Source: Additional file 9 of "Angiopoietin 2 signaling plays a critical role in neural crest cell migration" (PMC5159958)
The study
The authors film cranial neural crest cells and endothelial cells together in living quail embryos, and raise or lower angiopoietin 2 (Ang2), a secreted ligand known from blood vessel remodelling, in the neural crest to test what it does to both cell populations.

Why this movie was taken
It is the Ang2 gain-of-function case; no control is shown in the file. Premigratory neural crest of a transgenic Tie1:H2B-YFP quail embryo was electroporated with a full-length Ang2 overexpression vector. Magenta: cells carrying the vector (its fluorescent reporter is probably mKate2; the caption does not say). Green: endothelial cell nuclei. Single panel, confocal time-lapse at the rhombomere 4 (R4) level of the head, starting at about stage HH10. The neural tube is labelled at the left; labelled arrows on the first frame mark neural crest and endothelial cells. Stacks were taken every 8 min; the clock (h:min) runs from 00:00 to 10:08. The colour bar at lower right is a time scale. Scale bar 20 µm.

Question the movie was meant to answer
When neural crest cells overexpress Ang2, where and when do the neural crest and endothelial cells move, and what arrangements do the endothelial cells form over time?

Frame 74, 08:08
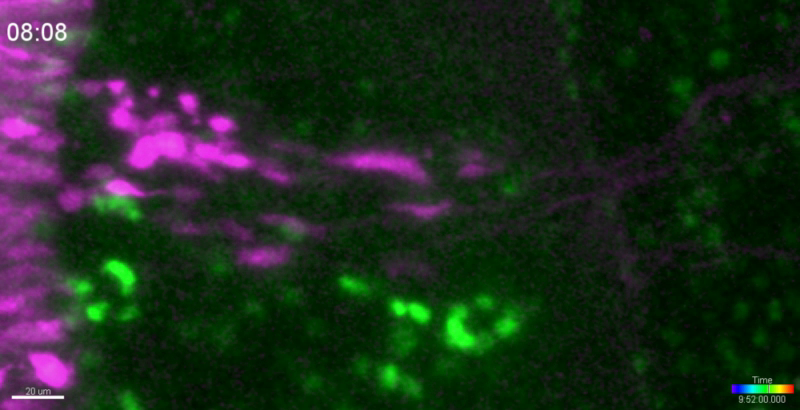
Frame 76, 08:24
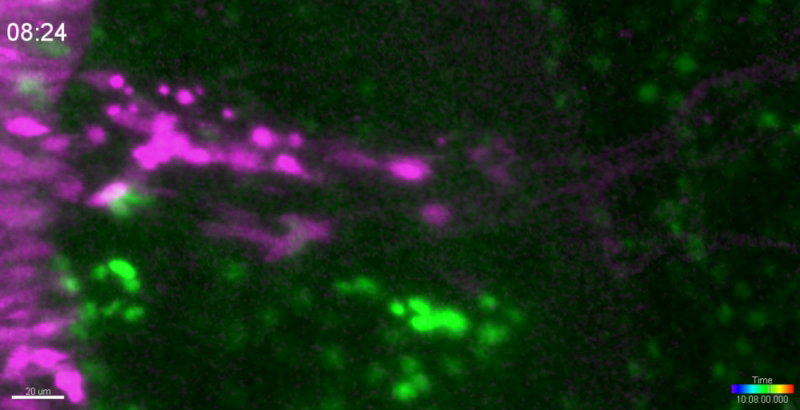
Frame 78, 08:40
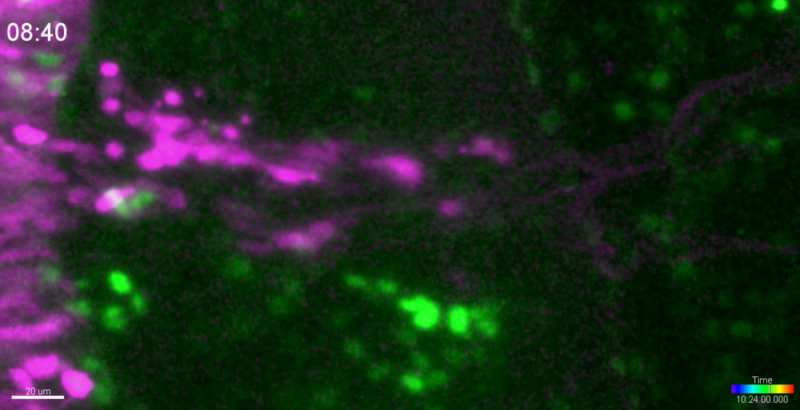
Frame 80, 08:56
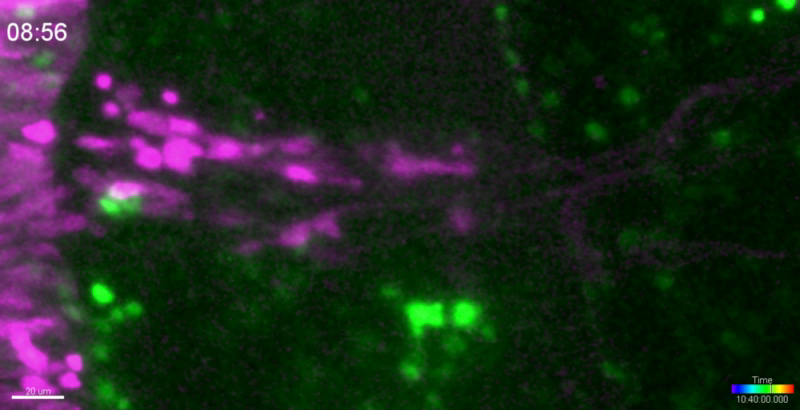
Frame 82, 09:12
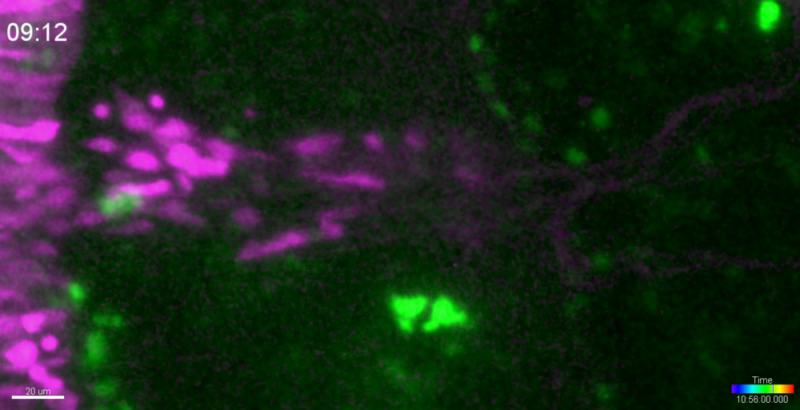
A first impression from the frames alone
A scatter of small round vector-positive bodies appears in the rear crest cluster and persists for about two hours. Seen: crest cells pack and round up at 07:36. From about 08:00 discrete round bodies, clearly smaller than neighbouring crest cells, surround the cluster and are still there at 10:08, while spindle-shaped cells beside them keep migrating. Inference: these could be apoptotic fragments, shed blebs or cytoplasts, or small living cells (one appeared to move outward with direction). Excess Ang2, vector load, electroporation or light exposure are all possible causes. If Ang2 is the cause, crest survival or adhesion would be a direct target, which an endothelial-focused reading would miss.

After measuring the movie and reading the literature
Crest cell fragments in one Ang2-overexpressing embryo
In one Ang2-overexpressing embryo, at least one bright neural crest cell buds and splits, about eleven small round pieces are seen at the peak, and they then dim and thin out, which looks like cell death (untested) and resembles fragmentation seen in the same paper's embryos without added Ang2.

The decisive tests could not be run: there is no death marker, no nuclear crest label in this movie, and no matched empty-vector movie. What follows is one embryo.

The bodies are real. One bright rounded crest cell, of two on the rostral edge at 07:44, buds at 07:52, is lobed at 08:00, and separate round bodies lie in its place by 08:08-08:24. By eye about eleven are present at 08:24 and three to five from about 09:28, so they decline rather than simply persist. They measure mostly 3.5-5 um. I followed one: about 12 um outward in 32 minutes, with one uncertain link, then about 4.5 um in 72 minutes, with uneven dimming. I did not trace every body to a parent.

The automatic counts are weaker than the pictures. The best detector peaked at five, against up to four earlier in this movie and up to four in the Ang2-shRNA stream; a looser count along the margin showed no step.

Rounding, budding and splitting into unequal spheres that fade is the usual look of apoptotic fragmentation (established knowledge); death is inferred. Migrasome-like vesicles of chick crest are smaller, 0.3-2 um. Living cytoplasts are not excluded.

Is Ang2 the cause? Untested. Two of five other movies argue against a need for it. In Additional file 4, without an Ang2 vector, at least two crest nuclei break into round clusters, although that is R6 with another label, and its rising spot count is confounded by a denser stream. In the Ang2-shRNA embryo round bodies lie beside the neural tube. Here too a labelled tube cell gives way to two round bodies. Against this, the shRNA R4 stream itself stays clean by eye, so an Ang2 contribution remains open. Vector load, electroporation, light or normal death would be enough.

The paper's searched text does not mention cell death. Figs 5, 6 and 8 were opened; Fig. 8B shows this embryo and the bodies without comment. Fig. 7, on fixed Ang2-FL cultures, was not opened. Fragments scored as cells could affect the trailing-cell motion in Fig. 6C or the stray cells in Fig. 5G, but nothing shows that this happened.

The nearest paper opened, PMC9270958, already treats apoptotic bodies and fragmented nuclei in chick crest. What is left is one live example in an Ang2 embryo. Verdict: a real, probably ordinary event. The reader's apoptosis option is favoured and the Ang2 link is untested. Counting bodies per labelled cell in empty-vector and Ang2 embryos under equal light, with a nuclear label, would settle it.

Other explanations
1) Ang2 overexpression lowers crest survival or adhesion, about 0.2: for, 1 of 1 Ang2 embryo shows it and 0 of 1 Ang2-shRNA R4 streams does, the paper reports changed pFAK, and Ang2 can act through beta1-integrin in endothelium; against, fragmentation in file 4 and round bodies by the neural tube in file 10, and bright neighbours that keep migrating. 2) Blebs, cytoplasts or vesicles from living cells, about 0.15: for, round, and the fate of the second bright cell is unresolved in the cluster; against, published migrasome-like vesicles are 0.3-2.0 um against 3.5-5 um here. Cytoplasts are not excluded. 3) Small living cells or division products, about 0.05: for, 11.6 um outward shift of one body; against, it then slows, and the pieces are many and unequal. 4) Focus or depth change revealing old debris, about 0.05: budding was seen, but part of the dimming could be depth.

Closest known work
Nearest paper opened: PMC9270958 (passages). Same: migrating chick cranial crest releases vesicles; dying crest scored by TUNEL-positive fragmented nuclei; apoptotic bodies named as a confounder. Differs: culture, vesicles 0.3-2 um, no Ang2. PMC4316742 (passages): Ang2 acts through beta1-integrin in endothelium; no crest, and no crest death in the passages read. Not opened, abstracts only: PMC4680872 (chick cranial crest apoptosis under high glucose) and PMC6706099 (unoptimised electroporation damages chick cells). Left as new: only a live example of such fragmentation in one Ang2-FL quail R4 stream. No search hit reported Ang2 causing crest death, which is a limited search.

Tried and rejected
Spot counting by component shape (swamped by tube and endothelial signal), half-maximum radius (missed small bodies), loose LoG maxima along the rostral margin (no clean step), and LoG plus roundness (weak peak of 5, overlaps the 0-4 of the shRNA stream). Intensity balance dropped because of saturation. 'Moved outward with direction': 1 body tested, early shift then slow. Migrasomes disfavoured on size.

